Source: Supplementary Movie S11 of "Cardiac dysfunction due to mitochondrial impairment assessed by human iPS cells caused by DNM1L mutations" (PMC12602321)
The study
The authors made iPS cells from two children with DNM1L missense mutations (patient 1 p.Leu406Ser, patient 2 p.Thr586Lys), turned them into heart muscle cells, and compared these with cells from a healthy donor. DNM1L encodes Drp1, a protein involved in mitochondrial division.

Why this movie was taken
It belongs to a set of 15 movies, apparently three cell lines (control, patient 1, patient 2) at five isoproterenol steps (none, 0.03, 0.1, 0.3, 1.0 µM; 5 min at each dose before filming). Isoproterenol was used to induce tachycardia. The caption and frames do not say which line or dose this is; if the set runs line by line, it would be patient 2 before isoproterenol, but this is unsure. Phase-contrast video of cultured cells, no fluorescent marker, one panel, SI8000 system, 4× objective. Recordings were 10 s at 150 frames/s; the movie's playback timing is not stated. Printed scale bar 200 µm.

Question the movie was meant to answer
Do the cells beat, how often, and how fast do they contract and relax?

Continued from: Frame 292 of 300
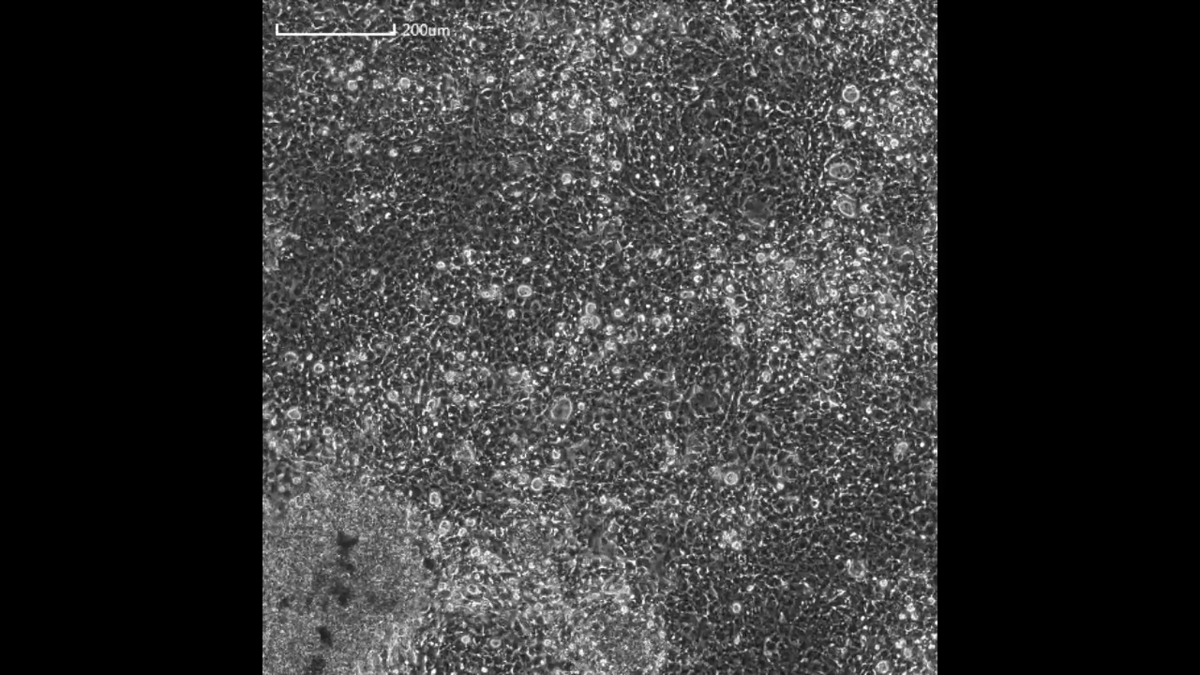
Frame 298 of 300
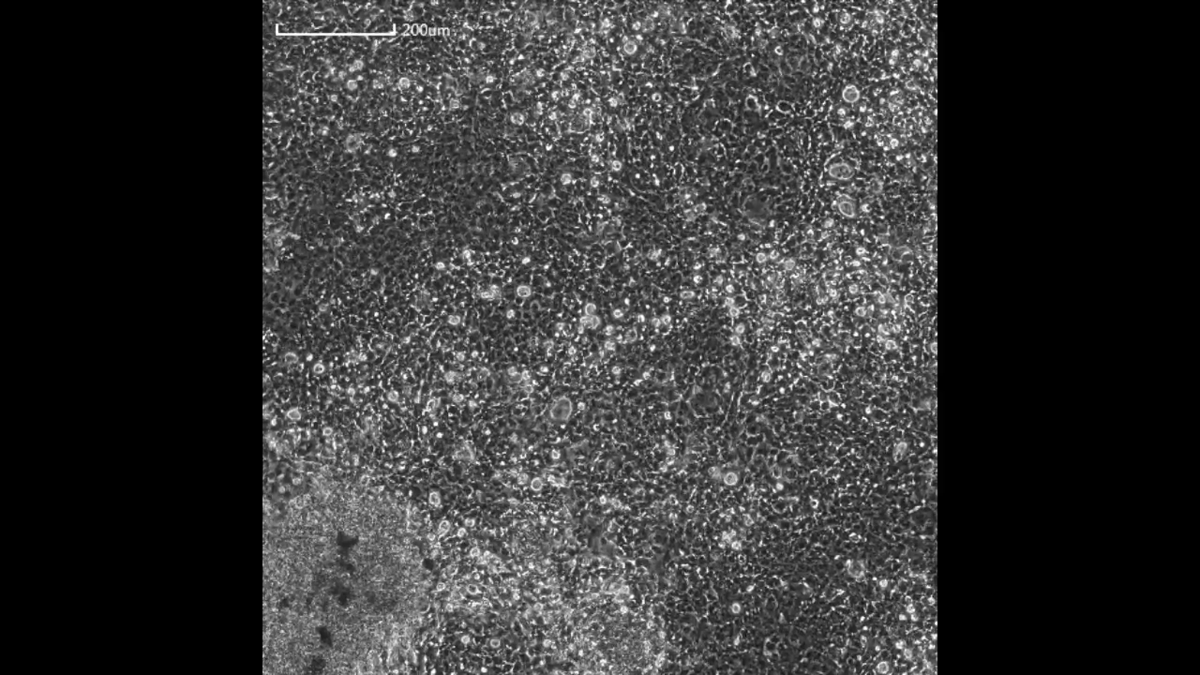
The sheet has relaxed from its fourth beat. Muscle far above the granular patch, still pulled toward the middle of the field at frame 292, springs back by roughly 1–2 µm, and the gap at the patch's edge returns its last 1 µm. Most of this happens by frame 294, with only about 0.2 µm of creep afterwards, and the deeper gaps stay put. Border and distant muscle finish together, probably as calcium falls, cross-bridges detach and stretched junctions and matrix release their strain across the sheet.

From frame 284 the visible movement again lasts about 11 frames, so each twitch looks alike. Onsets at frames 26, 82, 182 and 284 give intervals of 56, 100 and 102 frames with no beats hidden between them: one short interval, then two long ones. If 300 frames span 10 s, these correspond to about 32 and then 18 beats per minute. The sheet clearly beats, slowly and not quite regularly, but three intervals cannot tell a settling pacemaker from an occasional early beat or failed conduction. A Drp1 effect remains unsettled without a control.

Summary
In this sheet, spontaneous pacemaking probably triggers calcium entry and release, calcium engages the sarcomeres, and force passes between cells through junctions and matrix. No membrane, calcium or mitochondrial signal is visible, so those steps are inferred. The sheet twitches exactly four times, starting at frames 26, 82, 182 and 284 and peaking at 33, 89, 189 and 291. Each beat has two stages. In a quick first pull, clearest in the last three beats, muscle far above the granular patch moves about 1 µm away from the middle of the field. A larger swing follows, in which that muscle is drawn 1–3 µm inward and the patch border about 2 µm outward. Recoil is nearly over 11 frames after onset, and cells return to within about 0.5 µm of the same resting positions.

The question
The cells beat, at intervals of 56, 100 and 102 frames, with no contraction between. If 300 frames span 10 s, that is about 32 and then 18 beats per minute. Each beat peaks after about 0.23 s and lasts 0.3–0.4 s; mean speed across the sheet reaches about 14–16 µm/s in contraction and 13–15 µm/s in recoil.

Other movies help place it. Movie S12 shows the same field beating every 35–36 frames, and S15 an overlapping field every 22–23, while S10 shows a different culture. S11 therefore probably opens this line's series, before isoproterenol; which patient remains inferred from the order. In another hiPS-cardiomyocyte study the half-maximal rate response to isoproterenol was near 1 nM (PMC4690607), so a large change at 0.03 µM is plausible. In S1, probably the control before drug, beats come every 37 frames and mean peak displacement is about 3 µm against 1.1 µm here, with contraction and recoil speeds near 39 µm/s. That fits weaker, slower motion in this line, but one field each cannot establish a Drp1 effect.

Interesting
First, the muscle far above the patch moves out, back through rest, then inward within one beat, leading the border by about a frame and recoiling almost with it. Comparable sheets conduct at about 0.2 m/s and contract after regionally varied delays (PMC7511828), so uneven force development or passive pulling is likelier than slow conduction. The motion is clear, the cause a guess; voltage or calcium imaging with motion tracking would separate them.

Second, the patch border moves about 2 µm in every beat while its deeper gaps move about 0.5 µm. The patch may be stiff, non-contractile or evenly loaded. Troponin T and vimentin staining, calcium imaging and stiffness mapping would test this.

Third, the interval nearly doubles after the second beat, yet the last three twitches have almost the same spatial pattern. The trigger, or conduction into this field, seems to vary, not the contraction. Longer electrode-array recordings would distinguish an unsteady pacemaker from conduction failure.

